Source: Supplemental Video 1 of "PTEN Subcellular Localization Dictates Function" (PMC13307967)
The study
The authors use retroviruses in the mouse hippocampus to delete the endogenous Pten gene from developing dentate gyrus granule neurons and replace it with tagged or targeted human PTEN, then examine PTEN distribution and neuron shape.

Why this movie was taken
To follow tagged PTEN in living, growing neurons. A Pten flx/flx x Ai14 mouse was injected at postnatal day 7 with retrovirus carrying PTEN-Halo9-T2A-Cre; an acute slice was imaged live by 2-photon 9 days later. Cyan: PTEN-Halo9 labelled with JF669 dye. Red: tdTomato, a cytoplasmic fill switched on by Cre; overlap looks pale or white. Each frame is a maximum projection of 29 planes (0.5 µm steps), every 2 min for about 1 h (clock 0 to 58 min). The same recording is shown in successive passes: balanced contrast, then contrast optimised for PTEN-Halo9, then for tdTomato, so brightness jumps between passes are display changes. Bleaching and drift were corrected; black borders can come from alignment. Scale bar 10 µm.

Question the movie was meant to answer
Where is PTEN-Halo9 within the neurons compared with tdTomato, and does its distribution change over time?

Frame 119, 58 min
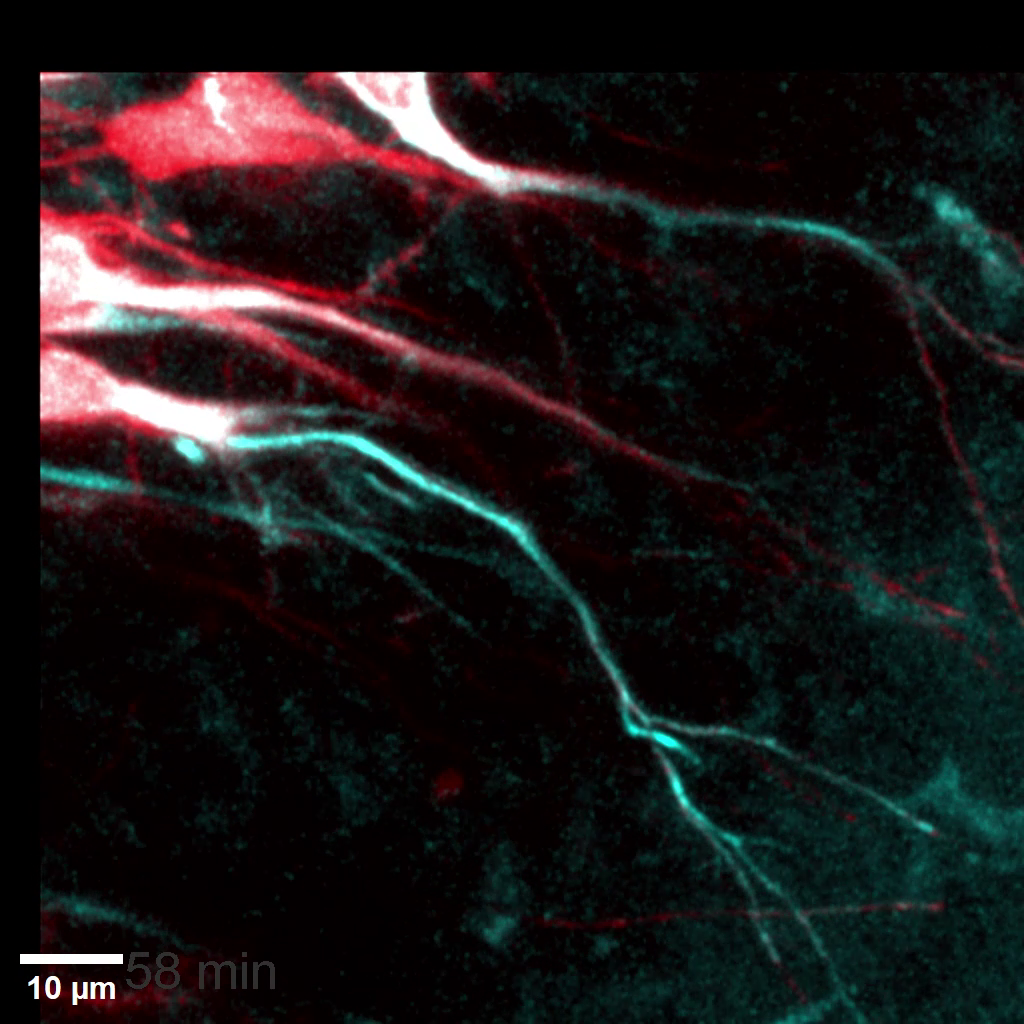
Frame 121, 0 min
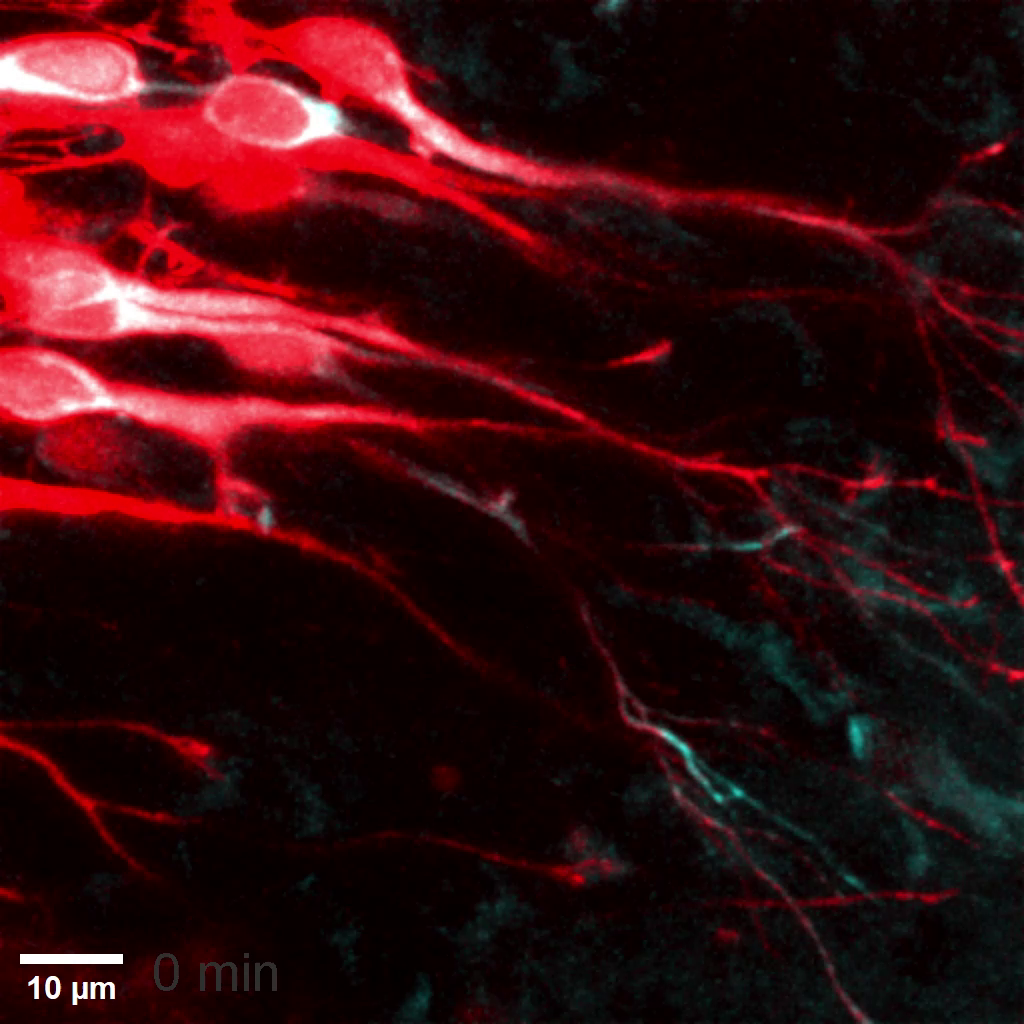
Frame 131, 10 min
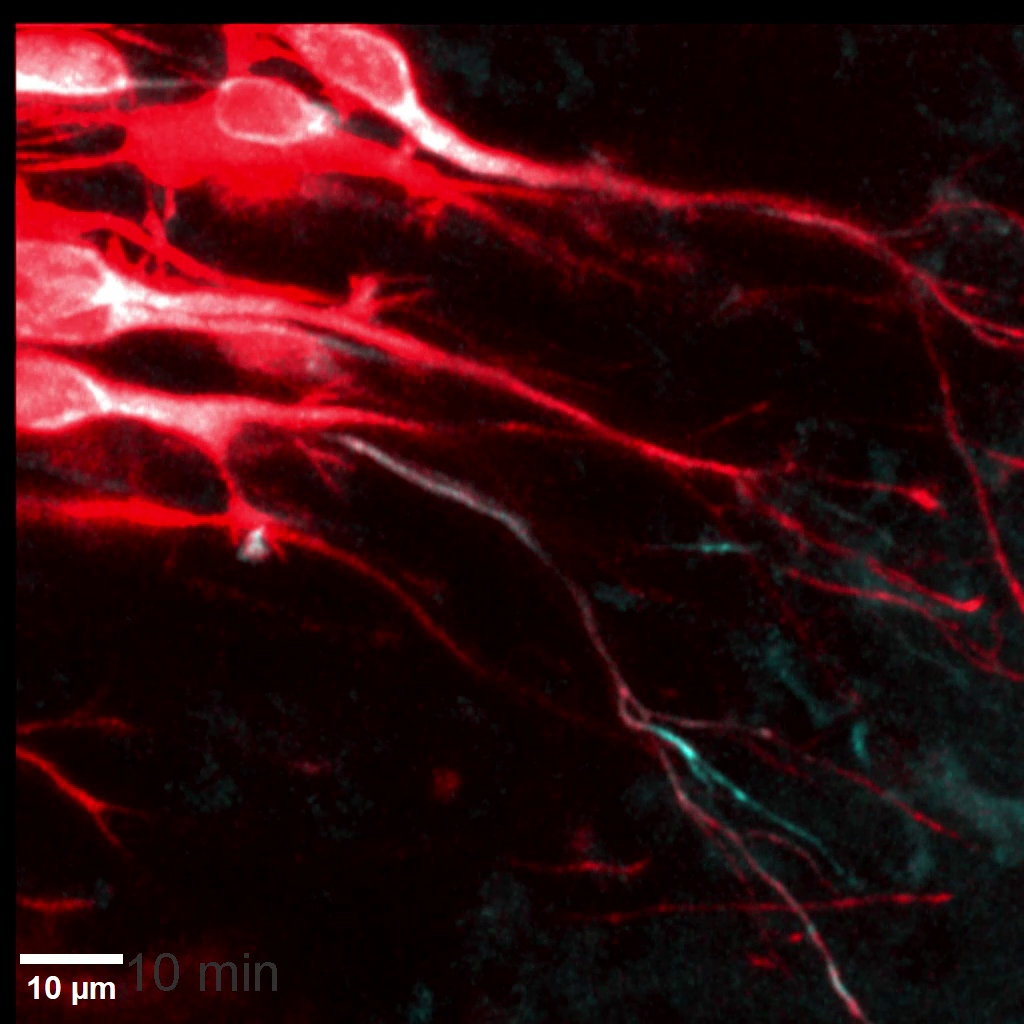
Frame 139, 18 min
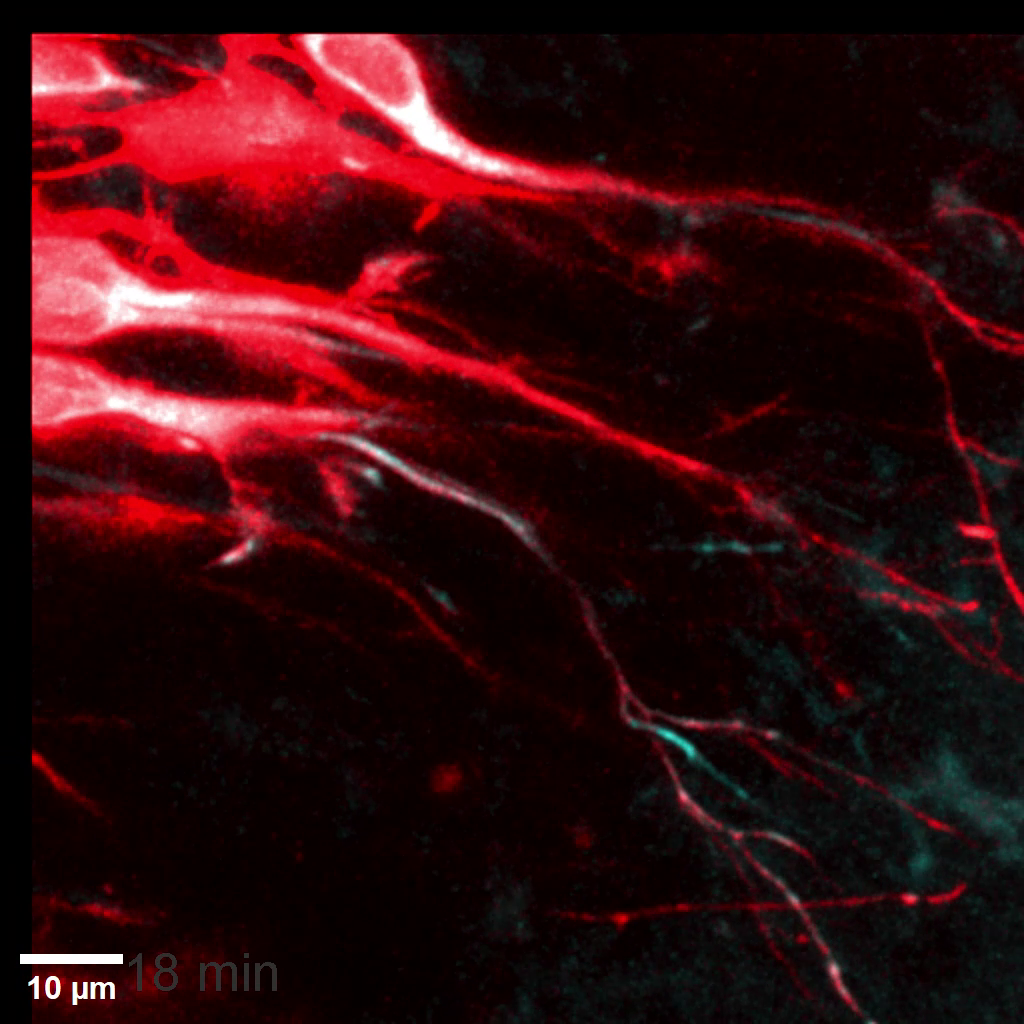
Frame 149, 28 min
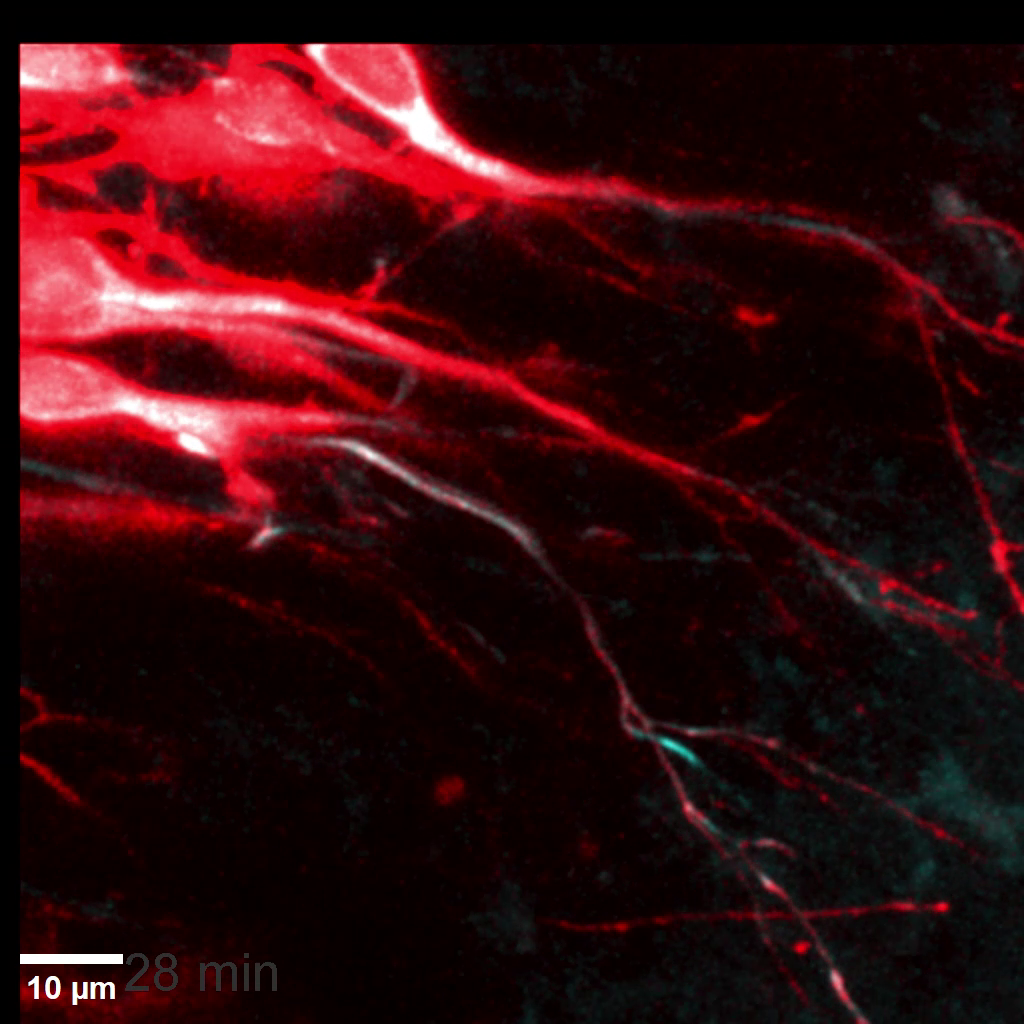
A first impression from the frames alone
Sibling protrusions end up with unequal PTEN: the stalling hook is PTEN-rich and the growing arm is PTEN-poor. Seen: within about 4 min the fan, which had trunk-like PTEN, resolves into a tdTomato-rich arm that spans the gap and a short hook with visibly more PTEN per tdTomato that then dwindles. At 18 min PTEN already lay along one side of the fan. Inference: PTEN could be sorted to the losing branch, locally lowering PIP3, or be left behind when actin and cytoplasm enter the winner. It could therefore be cause or consequence of stalling. The hanging process's PTEN-rich cap and the retracting twig's bulb fit the same pattern. The PTEN-rich twig under the long dendrite, which lengthens late, is a counterexample.

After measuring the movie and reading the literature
PTEN-rich hook beside a PTEN-poor arm
In one event in a mouse brain slice, a small protrusion appears to split into a PTEN-rich hook that fades and a PTEN-poor arm that extends; the difference is real, but whether both parts belong to one cell, and whether PTEN affects their fate, could not be tested.

Not tested, and not testable from projected movies: whether hook and arm belong to one cell, and whether PTEN changes their fate. What follows concerns one event.

A side protrusion on the upper trunk broadens into a fan and, between 18 and 22 minutes, resolves into an arm that crosses the gap and a short hook. The hook has more PTEN per tdTomato than the arm at 7 of 7 time points, 0.69 against 0.12 at 20 minutes and 1.09 against 0.13 at 22, and then fades.

The two dyes were excited at different wavelengths, and at 26 minutes the PTEN image alone is displaced by about 1 µm, so the channels were not captured together. For fast protrusions this can create false colour separation. The whole-field lag is short, about 12-24 seconds, but its sign near the hook is inconsistent. I therefore also divided hook PTEN by the brightest nearby red in the preceding, same and next time points. The contrast shrinks to about twofold at 18-20 minutes but remains about sevenfold at 22.

From 18 to 22 minutes PTEN in the hook box is nearly flat (339, 370, 371) while tdTomato falls threefold. That fits PTEN left behind as cytoplasm moves away. PTEN had risen between 16 and 18 minutes as the fan moved in, so earlier delivery is not excluded.

Equally, a tdTomato neurite with almost no PTEN lies on the PTEN-bearing trunk and leaves it at the stub; the hook's ratio matches that of separate PTEN-rich neurites, and PTEN and red are offset inside the fan at 12-16 minutes. Two touching cells would look the same. I put one fan at 42% and two cells at 40%.

Evidence on fate is mixed and weak. The first movie shows a slight tendency for PTEN-rich blobs to persist less (rho -0.08 and -0.11, 1,462 non-independent blobs), the second none (2,028 blobs). A growth cone in the second movie gains PTEN before retracting and loses it during retraction, and the long dendrite and distal branch stay PTEN-rich to 44 minutes. No sibling split was seen in that second movie.

The paper, with Fig. 1F-I and both videos, reports PTEN distributed independently of tdTomato and PTEN rising in colliding growth cones, but not this split. PTEN exclusion from protruding fronts is established in Dictyostelium. This is one well-seen case of a reported heterogeneity, with untested mechanism.

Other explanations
1. PTEN sorted to the losing branch, lowering PIP3 there (about 10%). For: hook dwindles; PTEN/PIP3 exclusion in Dictyostelium; hook-box PTEN rises 16-20 min; in movie 1 the ratio correlates weakly with lower persistence over 1,462 automatic blobs (rho -0.08 and -0.11; nominal p 0.003 and 0.00006; persistence at +2 frames 0.51 PTEN-poor, 0.40 middle, 0.44 PTEN-rich); the media-2 growth cone gains PTEN before retraction. Against: blobs are repeated and not independent, and the trend is non-monotonic; movie 2 shows none in 2,028 blobs (rho +0.01, -0.04); PTEN-rich long dendrite and distal branch (2 of 2) persist to 44 min; no net PTEN gain 20-22 min. The vertical-twig peak in a check moves about and may not be one object, so it is not counted.
2. Channel time offset (about 6% as whole cause). For: channels not simultaneous; local lag sign inconsistent. Against: the conservative control spans both directions and leaves 0.94 at 22 min versus 0.13 in the arm; hook lasts several frames. It could explain much of the 18-20 min contrast.
3. Thinness alone (about 2%). Against: the thin arm thread has almost no PTEN.
4. Display, saturation, bleaching: unlikely; neighbours in the same frame differ and low-gain data agree.

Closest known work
Nearest: PMC13307967 (source, opened). Same: PTEN/tdTomato independence in filopodia and growth cones, PTEN rise on collision. Left as new: one apparent sibling split with unequal PTEN, of unproven ownership.
PMC6203803 (opened passages): Dictyostelium PTEN excluded from the leading edge; mutually exclusive PIP3 and PTEN domains; pten-null cells make multiple pseudopods. Differs: amoeba, with PIP3 probe.
PMC3774355 (opened passages): PTEN needed for repulsive turning of Xenopus growth cones. Differs: axon, knock-down, no competing branches.
PMC3737352 (abstract only): PIP3 abundant in, and sufficient for, active growth-cone regions.
PMC3199247 (abstract only): PIP3 front, PTEN tail in Dictyostelium.

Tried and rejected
Channel-timing ghost: a short overall lag exists, calibrated with simulated delays; its direction near the hook is inconsistent between passes, so I rely on the t±1 red control instead. The 26 min frame: PTEN-only displacement, corrected before measuring. Population test: weak negative trend in movie 1, none in movie 2; automatic, non-independent blobs with no known-positive control, so it neither establishes nor excludes a link. Media-2 growth cone: distal ratio 0.17 rising to 0.6-0.8 at 12-26 min, retraction from about 28-34 min, ratio then falling to 0.3; red partly saturated, and automatic tip tracking jumped at 48 and 58 min. Media-2 bright tip (PTEN 150-254) gone between 16 and 18 min. Failed scripts: checks.

